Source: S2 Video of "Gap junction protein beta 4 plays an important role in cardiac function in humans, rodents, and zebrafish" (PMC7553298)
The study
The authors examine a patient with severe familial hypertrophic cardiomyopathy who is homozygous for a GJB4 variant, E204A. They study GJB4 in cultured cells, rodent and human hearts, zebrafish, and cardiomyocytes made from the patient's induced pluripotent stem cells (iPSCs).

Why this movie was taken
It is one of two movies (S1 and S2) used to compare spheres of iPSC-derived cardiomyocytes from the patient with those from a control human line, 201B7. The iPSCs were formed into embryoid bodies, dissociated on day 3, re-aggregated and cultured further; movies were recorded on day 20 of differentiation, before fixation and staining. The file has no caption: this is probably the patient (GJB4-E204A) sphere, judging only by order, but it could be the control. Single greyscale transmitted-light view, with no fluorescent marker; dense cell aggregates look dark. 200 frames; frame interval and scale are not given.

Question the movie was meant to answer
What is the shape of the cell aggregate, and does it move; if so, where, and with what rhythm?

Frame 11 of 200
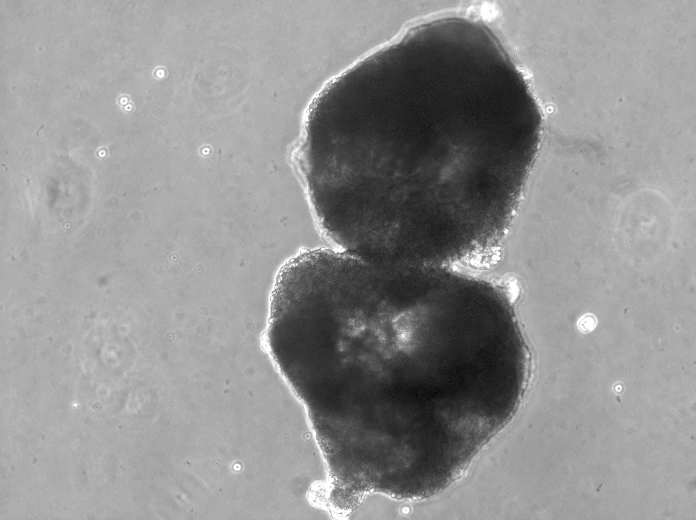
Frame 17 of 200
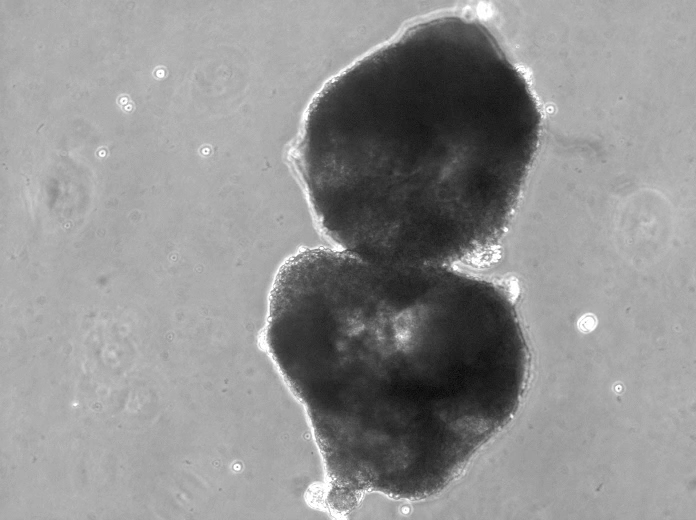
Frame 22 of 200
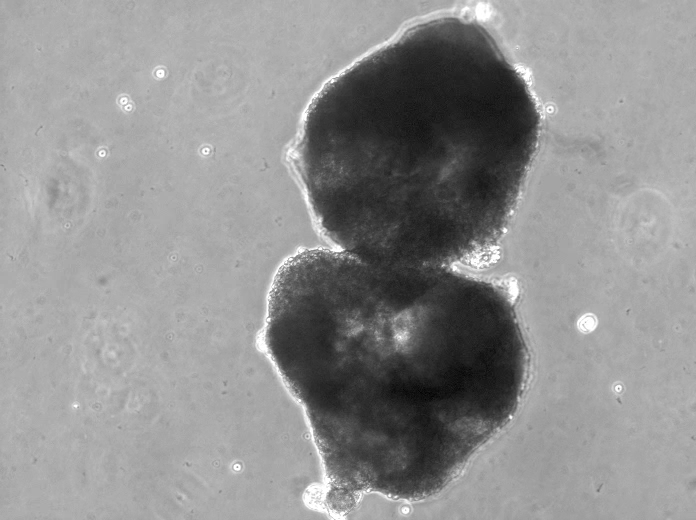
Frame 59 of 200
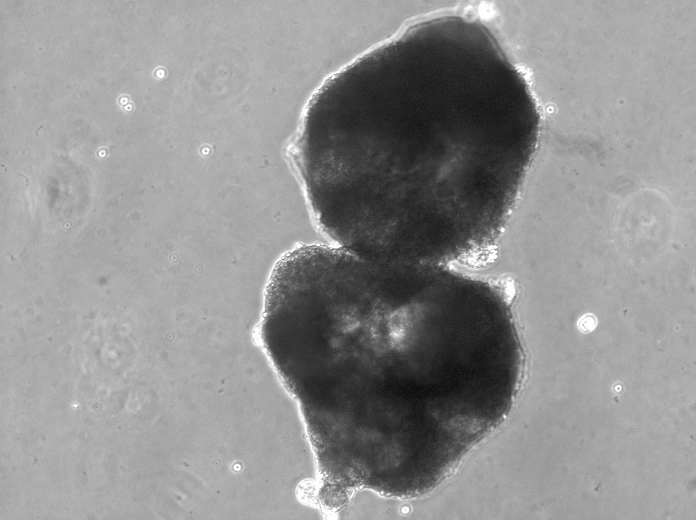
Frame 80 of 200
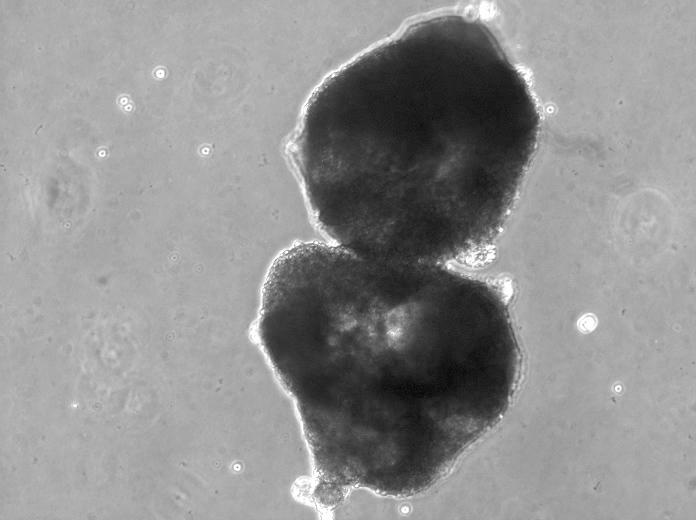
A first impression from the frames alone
Beating seems to ratchet the whole aggregate round in steps. Seen: the pair turns about 4.4 degrees in one direction over ten beats (measured in the notes). Free cells stay put and the angle between the lobes is unchanged. The kymograph across the lower lobe's right flank changes in steps at the beats, with smaller creep between them. Inference: a symmetric contract-relax cycle gives net movement only if friction or adhesion is asymmetric, so the aggregate may grip the dish at one flank and slip elsewhere. Alternatively, the beats only release a stored twist in steps. Video compression could exaggerate the steps.

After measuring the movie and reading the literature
Beating heart-cell clump turns stepwise with each beat
One two-lobed clump of beating heart cells grown from human stem cells turned about half a degree the same way at each of nine beats, because each beat swung it forward farther than it swung back; what makes the swing uneven is untested.

The tests that would settle the cause, stopping or pacing the beat and changing the dish surface, cannot be run on a published movie. What follows is firm on the motion and tentative on its cause, for one aggregate.

A clump of beating heart cells contracts, relaxes and might be expected to end where it began. This one does not. Two dark lobes joined at a neck turn 4.5 degrees in one direction over nine complete beats, and 9 of 9 beats contribute with the same sign. The lobes registered separately agree, the background turns 0.02 degrees or less, known synthetic turns are recovered, and the outline alone gives the same steps. About nine tenths of the rotation falls within beats. Sideways shift differs: nearly half is slow creep between beats.

Each step has one form. The upper lobe swings first, the lower follows in 9 of 9 beats, the pair bends by about a degree, and then recoils part of the way. The net turn is what recoil fails to undo. The angle between the lobes is therefore unchanged only at rest.

The first reader proposed asymmetric grip, or release of a stored twist. A fading load certainly matters: steps shrink toward a plateau and correlate with the creep that follows them. Suspended particles also drift leftward in the rests, as the aggregate does, and that drift fades too. They may be dragged by the clump, since they are on average slower and slow down with distance, but a weak flow that pushes it cannot be excluded.

Against release alone, the forward swing shows no trend while recoil doubles, and about 0.36 degrees per beat remain when creep is extrapolated to zero. That is a nine-point regression and creep may include an elastic tail, so I put an active contribution at slightly under even odds. Asymmetric friction would not be required, because lobes moving out of phase make a non-reciprocal stroke, looping the same way in 9 of 9 beats. That this loop drives the turn is inference. The net pivot lies near the upper right flank, but forward and return strokes pivot elsewhere, so a fixed hinge is not shown.

The only comparable movie, S1, beats but turns about 0.02 degrees over three beats, and nothing here bears on GJB4. The paper reports only that beating and morphology did not differ. Ten searches of open papers found no free cardiac aggregate turning with its beat; the nearest opened result is net motion of oscillating artificial chains.

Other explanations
1. Beats only release a stored twist or settling after handling (about 0.3). For: exponential shrinkage, e-folding about 11 beats; early creep in the same direction. Against: constant forward swing; 0.365 +/- 0.032 deg per beat left at zero creep.

2. A slow leftward flow pushes the aggregate and beats free it in steps (about 0.15). For: in late rests suspended particles drift left at 0.047 +/- 0.004 px/frame, fading from 0.064 to 0.029, and still 0.033 +/- 0.010 more than 160 px away (14 tracks); aggregate creep is leftward too, 0.09-0.11 fading to 0.02 px/frame. A push on a body held at the upper right would turn it this way (inference). Against: particles are on average slower than the aggregate and slower with distance, as if dragged by it; there is no clear swirl in rest (tangential 0.006 +/- 0.005; rests 1-3, 0.017 +/- 0.008); tangential displacement per cycle, 0.59 +/- 0.08 px, is mostly from beats. Flow alone, without beats, does not explain the steps.

3. Stage or camera drift (below 0.01). Against: background fixed.

4. Compression makes the steps (about 0.02). For: only a compressed MP4. Against: creep of 0.02-0.1 px/frame is resolved; steps have overshoot and recoil; outline alone agrees.

5. Out-of-plane roll (about 0.04). Against: resting area constant to 0.1%, lobes turn equally. Depth is unmeasured.

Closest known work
Nearest opened: PMC6189840. Same: oscillation of a flexible chain gives net motion near a surface, discussed through the scallop theorem. Differs: magnetic particles, driven from outside, translating. Left as new: the same kind of net motion at each beat of an unengineered cardiac aggregate, as rotation, in one example.

PMC8313529 (opened by keyword). Same: self-beating cardiomyocyte spheroids. Differs: compressed between plates; keywords for rotation, translation and fusion hit only the reference list.

PMC10643565 (opened by keyword). Same: video of beating cardiomyocyte clusters. Differs: embedded in hydrogel, rotated by a stage.

PMC6895104 (abstract only). Same: displacement of beating cardiomyocyte tissue. Differs: contraction analysis; abstract reports no net turning.

PMC10456507 (abstract only). Same: two touching oscillating bodies propel themselves. Differs: bubbles in sound.

Cardiomyocyte-driven engineered swimmers and walkers exist (recalled, not found or opened here).

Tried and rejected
- Camera drift and compression as the cause: rejected.
- My own earlier conclusion that no ambient flow exists: withdrawn. A check gave no significant late-rest tangential drift, but a per-track test found a leftward drift in rests.
- Steady swirl with the aggregate: 92% of tracks co-rotating in a check, 60% with a wider mask; not claimed.
- A visible anchor at the pivot: a dark streak and a round cell beside the right flank stay put, but no attachment could be shown.
- Shifting the beat comb as a phase control: uninformative, the windows then sample the swing.
- Any link to GJB4: not testable with one aggregate per line and uncertain labels.

